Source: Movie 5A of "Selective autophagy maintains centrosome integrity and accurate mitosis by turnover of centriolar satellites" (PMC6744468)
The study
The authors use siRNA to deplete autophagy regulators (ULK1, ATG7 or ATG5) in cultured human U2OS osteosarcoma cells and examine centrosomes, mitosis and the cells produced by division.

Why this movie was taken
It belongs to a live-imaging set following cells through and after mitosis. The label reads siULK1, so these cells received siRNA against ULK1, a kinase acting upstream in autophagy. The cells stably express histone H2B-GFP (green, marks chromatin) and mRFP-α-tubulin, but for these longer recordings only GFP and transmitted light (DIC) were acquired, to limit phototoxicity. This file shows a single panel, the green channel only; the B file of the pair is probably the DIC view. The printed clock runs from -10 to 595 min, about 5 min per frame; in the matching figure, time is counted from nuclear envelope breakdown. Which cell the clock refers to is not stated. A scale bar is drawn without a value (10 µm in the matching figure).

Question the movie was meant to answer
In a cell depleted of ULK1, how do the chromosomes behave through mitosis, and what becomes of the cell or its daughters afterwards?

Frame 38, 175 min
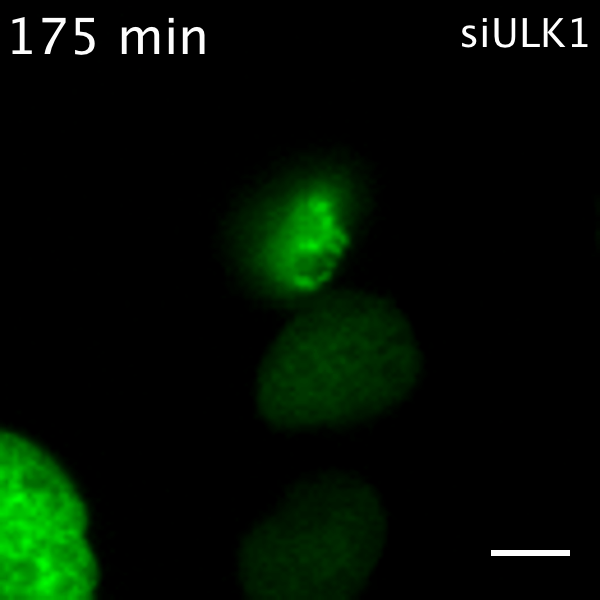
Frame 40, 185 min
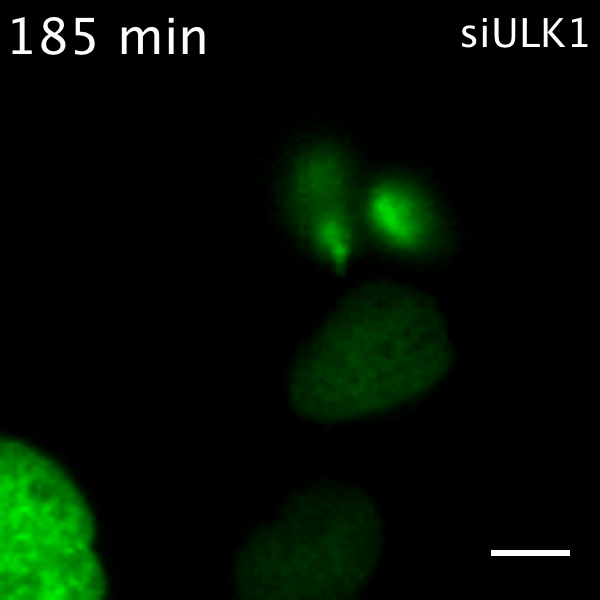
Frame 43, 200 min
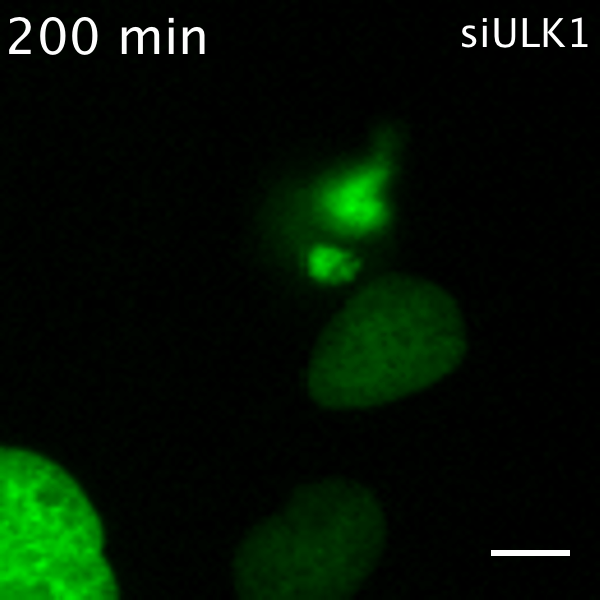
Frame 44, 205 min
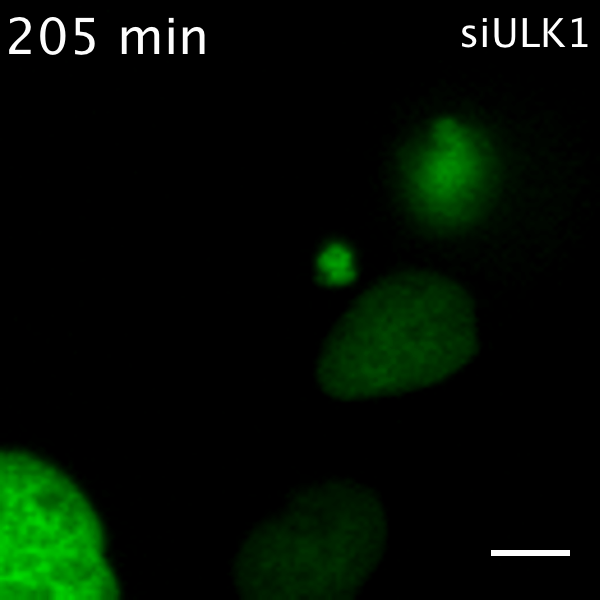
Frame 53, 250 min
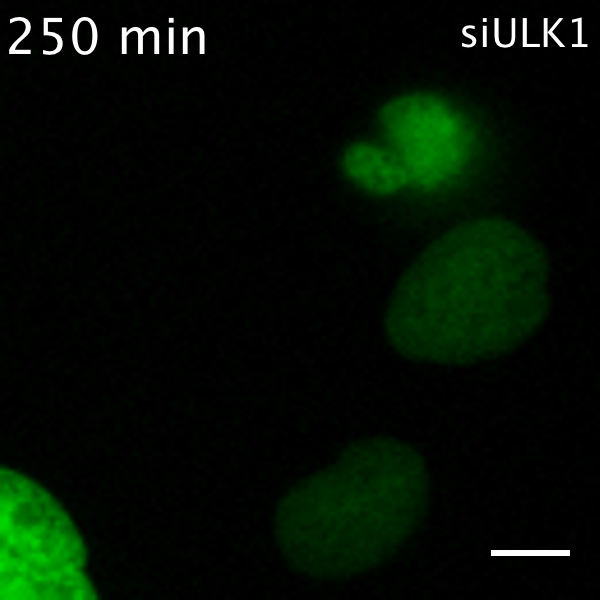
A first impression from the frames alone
One nucleus holds half the chromatin and the other two share the other half, as if only one spindle pole had split. My notes measured H2B-GFP shares of about 49–50% (large), 36% (bean-shaped) and 14–15% (small) at 375 and 585 min. If sister chromatids separate to opposite poles, a pole in a tripolar spindle can receive at most half the chromatin. It reaches half only when no chromosomes lie between the other two poles. The shares therefore suggest a V-shaped or nearly bipolar plate, in which the large pole took one sister of nearly every chromosome and the other sisters were split between two poles. This fits 185 min, when one compact mass faced a longer, two-part group. It also fits the single narrow plate at 125–160 min better than a symmetric three-armed plate does. If right, the cell divided as a bipolar cell with one divided pole, so the large nucleus could hold a near-complete set. Single-plane fluorescence of lobed nuclei makes the exact 50% uncertain.

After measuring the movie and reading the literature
One daughter nucleus keeps half the chromatin
In one human cancer cell lacking ULK1, one new nucleus held about half of the chromatin and two unequal nuclei held the rest; whether a single divided spindle pole caused this was not visible.

What is untested comes first. This file has no tubulin, centrin or chromosome label, and it holds one three-way division. The other 4 cells examined contain none. So the measured shares stand for 1 of 1 cell, and the split-pole mechanism is inference.

The cell forms a narrow plate by about 115-155 min, then between 180 and 185 min separates into a compact right-hand mass and a longer, two-part left-hand group. Transmitted light shows three lobes, the smallest holding the lower-left chromatin. The daughters bleb and round up. At about 225 min the small piece rejoins the body with the large nucleus, while the future bean nucleus rides in a rounded body that flattens by about 335 min. A line later lies between the bean's compartment and the other.

The claimed shares are correct: 49, 36 and 14% over 41 frames of this cell. They survive offset and gamma changes, and a fit to a fully defocused frame gives 48-49, 36-38 and 15-16%, which reduces the single-plane worry. A similar measurement gives 50:50 in a control and a siATG7 two-way division. At 185 min the compact mass holds about 51-52% by two methods, though an assumed gamma of 0.6-1.6 moves this between 48 and 58%. At 190-220 min masses overlap or defocus and the methods disagree (35-82%), so the half is measured at 185 min and again from 335 min, not continuously.

If sisters always part to different poles, a near-half share leaves few chromosomes between the other two poles, as expected of one intact pole facing a split one. The paper reports that one or both poles fragment, but its siULK1 tubulin example has several disordered foci and no anaphase. A two-pole anaphase with one half-set broken by lagging or blebbing predicts the same numbers. Sisters can stay together in multipolar cells (PMC2289843), so half is not a strict ceiling, and variable tripolar arms reach 48% in about 23% of simulations. I put one split pole at about 45%. 'Near-complete set' is unsupported by any identity test.

Fig. 2a shows this very cell as a segregation error without shares. PMC2289843 already reports unequal tripolar shares of 18-46%. What remains new is one well-measured ULK1-depleted case. Live centrin and tubulin with FISH in many siULK1 divisions would test recurrence and mechanism.

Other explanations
1. Two-pole anaphase in which one half-set was broken up by lagging chromosomes, blebbing or abnormal cytokinesis, with no third pole (about 33%). For: same 50/50 first split; straight plate; small mass in its own lobe; violent blebbing. Against: the small mass holds 14%, about 29% of a half-set, and is distinct from the first anaphase frame. Existing data do not separate this from the best reading.
2. Unequal three-pole segregation landing near half, including unseparated sisters (about 17%). For: reported in PMC2289843; with uniformly variable arms the largest share reaches 48% in about 23% of simulated divisions, and unconstrained shares fall at 48-51% in about 9%; 3A shows a branched arrangement. Against: equal random arms essentially never reach 48%.
3. Large nucleus formed by later fusion of two pole groups (about 3%). Against: the right mass already holds about half at 185 min.
4. Measurement artefact (about 2%). Against: defocus, offset, gamma, threshold and control tests of the late nuclei.

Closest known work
Nearest: PMC2289843 (opened). Tripolar ana-telophase poles held 18-46% of total DNA in 3-D, bipolar controls about 50%; segregation patterns varied and sister separation was often unsynchronised; one H2B-GFP film showed a pole dividing again in anaphase. Same: unequal three-way chromatin shares. Differs: WiT49, SW480 and HEK293 cells, no ULK1 loss. Left as new: one ULK1-depleted U2OS cell with shares 49/36/14, just outside that range, and traced back to a half-and-half first anaphase frame.
PMC5575028 (opened): embryo tripolar mitoses, each parental chromosome in two of three lineages, the rule behind the half limit.
PMC13325660 (opened): spontaneous viable tripolar mitoses, variable or polyploid progeny, cytokinesis failure.
Abstract only: PMC5474744 (mitotic delay fragments centrosomes); PMC2719800 (multipolar spindles coalesce, multipolar anaphase rare).

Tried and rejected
First segmentation failed because background is clipped to zero; redone. Watershed at 190-220 min gave 58-82% for the large or right mass and a fit at 195 min gave 35%; these contradict a stable half if taken at face value. I give them little weight because masses overlap or one is far out of focus, but they mean continuity of the half from 185 to 335 min is not measured throughout. Later siCTRL frames and some siATG7 frames merged the daughters and gave no share. Transmitted light at 365-595 min shows a line between the bean's compartment and that of the large nucleus; whether cytoplasm is fully separated is unresolved.

